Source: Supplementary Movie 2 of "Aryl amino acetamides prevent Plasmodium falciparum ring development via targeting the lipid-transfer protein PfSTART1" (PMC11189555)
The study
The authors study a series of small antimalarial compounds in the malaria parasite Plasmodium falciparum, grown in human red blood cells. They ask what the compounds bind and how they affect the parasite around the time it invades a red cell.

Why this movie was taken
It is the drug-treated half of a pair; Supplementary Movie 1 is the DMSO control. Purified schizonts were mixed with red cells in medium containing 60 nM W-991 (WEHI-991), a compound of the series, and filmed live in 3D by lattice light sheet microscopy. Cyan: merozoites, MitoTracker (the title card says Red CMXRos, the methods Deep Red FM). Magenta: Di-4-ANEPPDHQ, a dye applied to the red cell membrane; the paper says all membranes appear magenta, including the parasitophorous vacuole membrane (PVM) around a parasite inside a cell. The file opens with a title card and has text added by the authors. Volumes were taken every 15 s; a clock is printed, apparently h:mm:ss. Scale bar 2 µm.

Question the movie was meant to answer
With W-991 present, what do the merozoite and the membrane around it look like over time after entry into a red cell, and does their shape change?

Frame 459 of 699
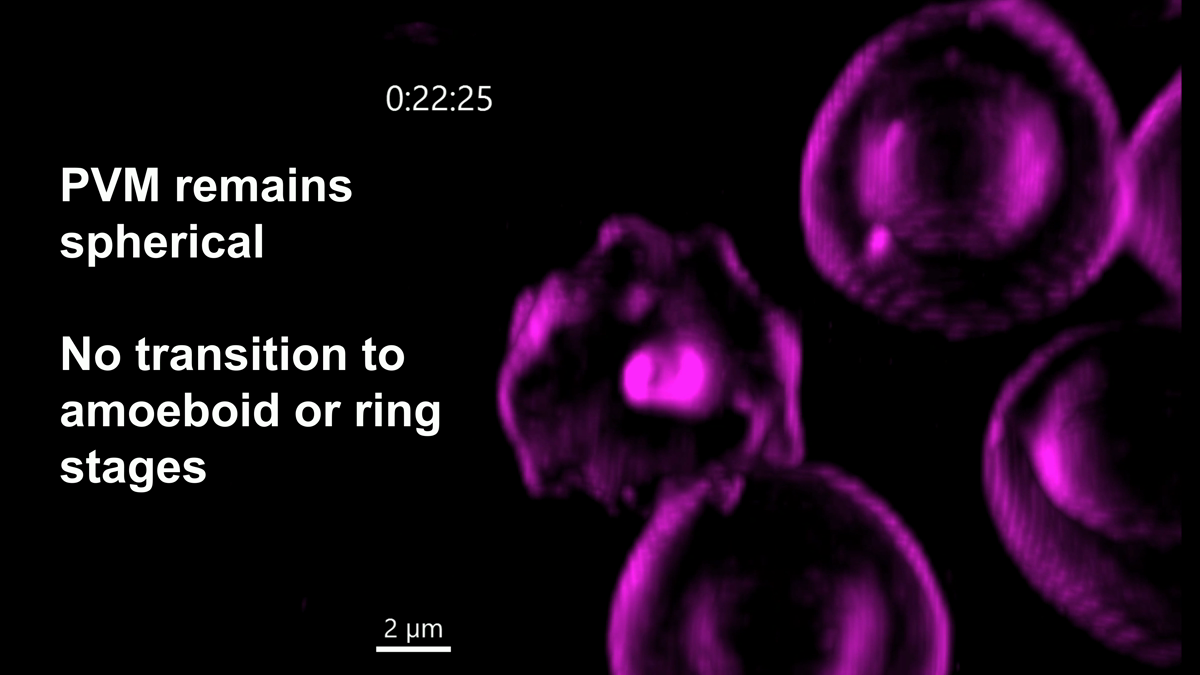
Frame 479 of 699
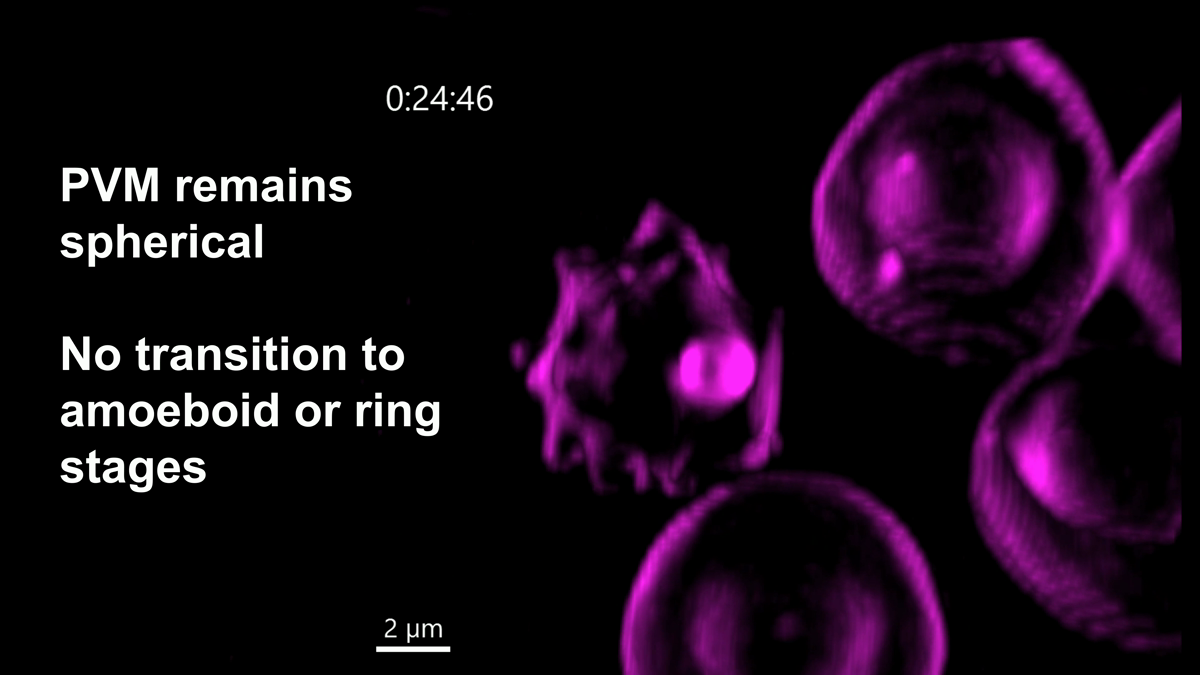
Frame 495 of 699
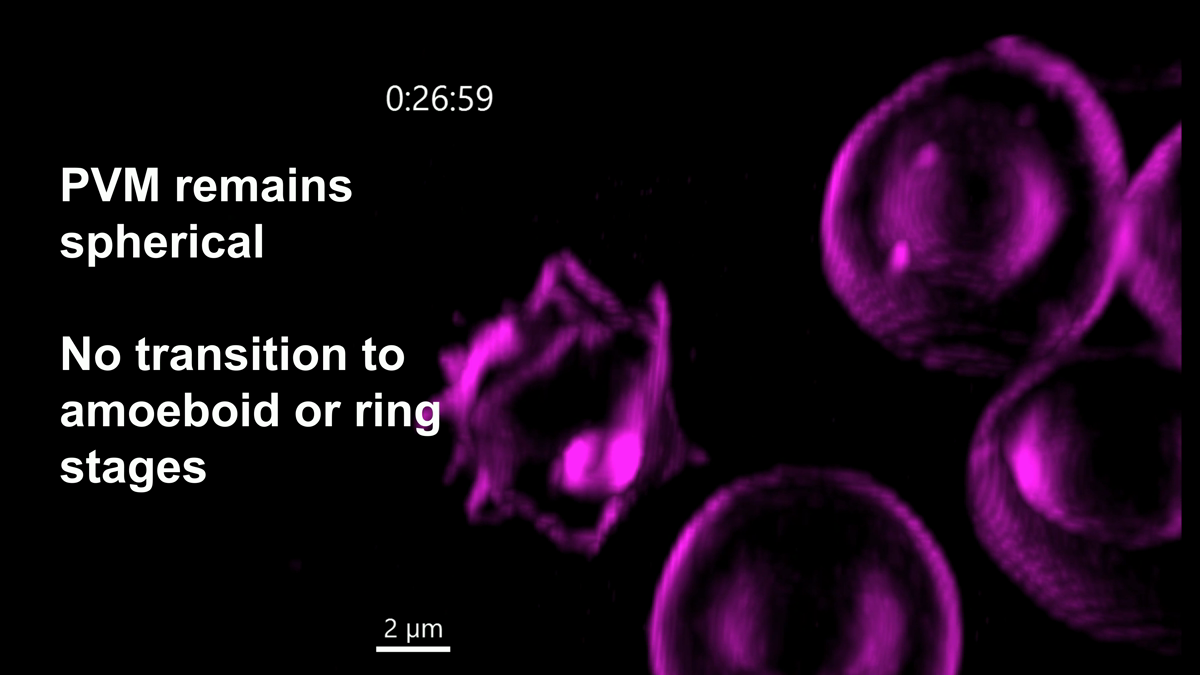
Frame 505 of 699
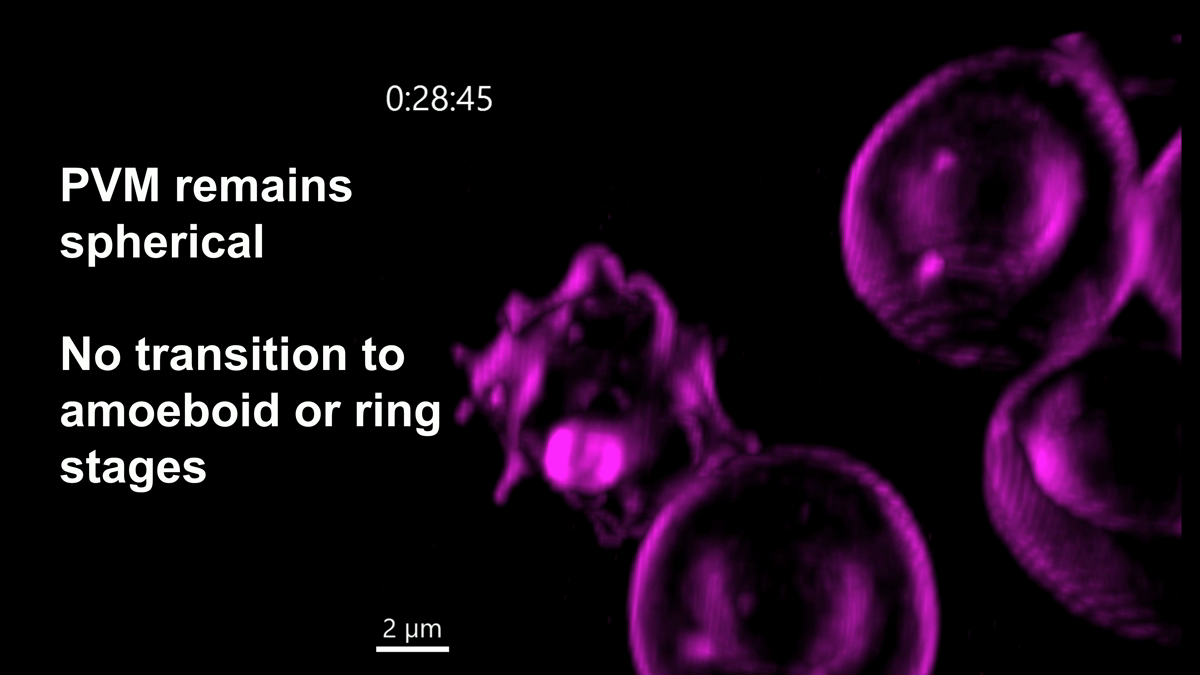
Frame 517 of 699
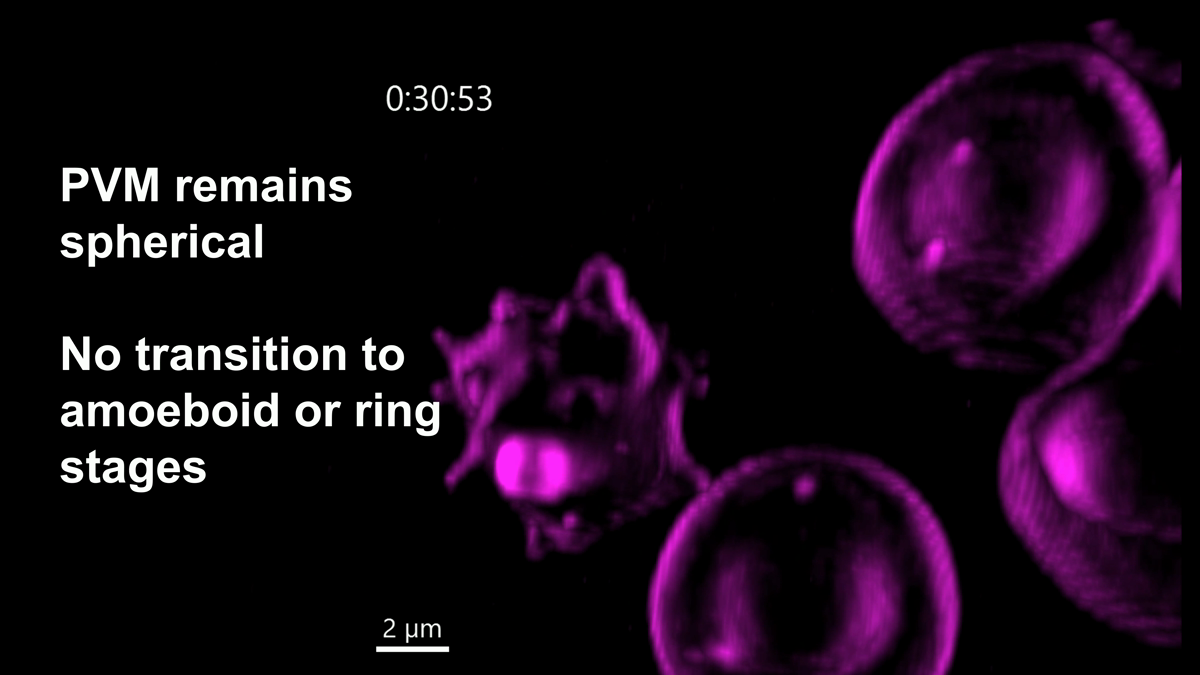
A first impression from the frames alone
Host crenation comes in two phases: early buckling, a 20-minute angular plateau, then full spiculation and slow recovery. The frames show the host buckling by 0:01:03 and staying angular to about 0:20. Narrow spicules appear around the rim from about 0:23:36, its profile narrows to roughly 7 µm, the spikes flatten after about 0:40, and the cell ends smoother at about 9.5 µm. The lower neighbour, in the same drug, dye and light, never spikes. Echinocytosis normally begins within a minute or so of entry and eases within minutes, and the background does not explain a strong phase starting more than 20 minutes later. My inference is a delayed second insult, such as a leaky or unresolved entry site, slow calcium or potassium flux, or late lipid insertion from the parasite. Turning of the cell and faster playback could exaggerate how abrupt it looks.

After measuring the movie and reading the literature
One invaded red cell spikes 20 minutes late
In the one drug-treated example filmed, the invaded red cell buckled only on one side in the first minutes, kept a smooth free edge while slowly narrowing for about 21 minutes, then became spiky all round and needed about 20 more minutes to smooth, whereas the one control cell spiked before 2 minutes and was smooth by 9 to 10 minutes.

First the limit: this is one treated cell against one control. Host volume, calcium and other treated cells could not be tested, so no cause and no drug effect is claimed.

After entry a red cell normally turns spiky in about half a minute and recovers in 5-10 minutes; some invasions give no spiking. The control cell fits: smooth at 1:12, spiky at 1:49, smooth by 9-10 min, and my outline measure detects it (0.05-0.13 µm before, 0.30-0.37 during, 0.11 at 9:06).

The W-991 cell does show two steps. At 1:03-1:15 it buckles, but only at the top: top-edge roughness goes from 0.04 to 0.20-0.24 µm, while the left edge, which touches no other cell, stays at 0.04-0.06 µm until 21.3 min. It then climbs to 0.12, 0.19, 0.26 and 0.31 µm by 26-28 min, stays near 0.35 until 35 min and falls to 0.11 by 45-50 min. Three thresholds agree on the left edge. Spicules surround the rim from 23:36. The lower neighbour never spikes by eye.

The plateau is not a complete pause. Fitted diameter falls from 9.3 to 8.3 µm before 21 min, reaches 6.5 µm at 28-31 min and recovers to about 8.9 µm. I therefore prefer slow progression to a threshold, at about 0.4, over a separate second insult at 0.27; the sharp rise of a previously smooth edge speaks for the latter. The cell parts from its upper neighbour at 21:29-21:43, just at onset. I first thought contact had held it flat, but the contact-free edge was smooth too, so this is now unlikely.

Other points against a simple reading: the neighbour also narrows by 8% after 21 min, the cell turns, the view is cut open, top-edge recovery depends on the threshold, and a late merozoite could be missed because cyan has faded. A second cell in the DMSO field also crenates late, from unknown cause.

Fig. 7A prints this cell angular at 15:00 and spiky at 30:00, without comment; Fig. 7B and S6 plot only the vacuole. Delayed host recovery with entry but no ring is already known after AMA1 knock-down, and prolonged crenation with actin/profilin inhibitors. Only the late onset is left as new. The authors' 20 treated and 22 control events, scored for host onset, peak and recovery, would decide it.

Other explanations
1. Delayed second insult in the host (leaky entry site, ion flux, lipid imbalance), the first reader's view: about 0.27. FOR: smooth free edge until 21.3 min, then quick rise; AMA1-depleted merozoites that enter without ring conversion show delayed host recovery, and a resealing defect was suspected. AGAINST: narrowing had begun earlier; no lysis, unlike SUB2 or AMA1 loss; no direct signal.
2. Contact with neighbours held the cell flat until it came loose: about 0.12, lowered after a check. FOR: separation at 21:29-21:43 coincides with onset. AGAINST: the left edge touched nothing during the plateau yet was smooth; separation may result from shrinking.
3. Second merozoite at about 21 min: about 0.08. FOR: cyan undetectable after about 9 min, so it could be missed; a lobe lies beside the vacuole from about frame 381. AGAINST: no body seen arriving; the lobe precedes the spikes by about 5 min.
4. Viewing change as main cause: about 0.08. FOR: view jump and turning at 21 min; neighbour narrows 8%. AGAINST: host narrows about 20% in 6 min and spikes appear on the whole rim.
5. Light, dye or medium damage: about 0.05. FOR: neighbour narrows 8%. AGAINST: neighbours do not crenate and the host recovers under the same light.

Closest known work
Nearest: PMC4344246 (Weiss 2015; passages opened). Normal echinocytosis starts about 30 s after entry, lasts 5-10 min, and follows 73-92% of invasions, so its absence at first is not rare. With R1/RON2 block echinocytes often fail to recover in 30 min; AMA1-knock-down merozoites that entered made no rings and host recovery was delayed. Same: entry, no ring, long-lasting host crenation. Left as new: full crenation starting only about 21 min after entry.
PMC10128974 (opened): MMV291 or cytochalasin D merozoites do not enter but prolong echinocytosis. Differs: no entry, other target.
PMC7723409 (opened): SUB2/AMA1 loss, then rounding and lysis. Differs: this cell recovers.
PMC8206130 (opened): same imaging; echinocytosis lasts a few minutes.
PMC10113305 (abstract only): Yoda1, calcium rise and rapid echinocytosis.
Not found, not read: the first M-833 screen (ref. 11), which may describe host crenation under this series.

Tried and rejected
Contour metric 1 gave high roughness for the round cell, rejected. Metric 2 (whole rim) mixed in contact zones; used only for the neighbour and sizes. Free-arc metric detects the control's known phase (0.05-0.13 before, 0.30-0.37 during, 0.11 at 9:06); its later DMSO values are contaminated by rim gaps and a neighbour and were read by eye. My first idea, that release from neighbours completed the crenation, was tested with the split arcs and came out against it. A second cell at the edge of the DMSO movie crenates at about 46-56 min and smooths by about 58 min; it is cut off and its start is unknown, so it is no repeat, but it shows late crenation in the DMSO field. Search for a late merozoite was weak because cyan had faded.

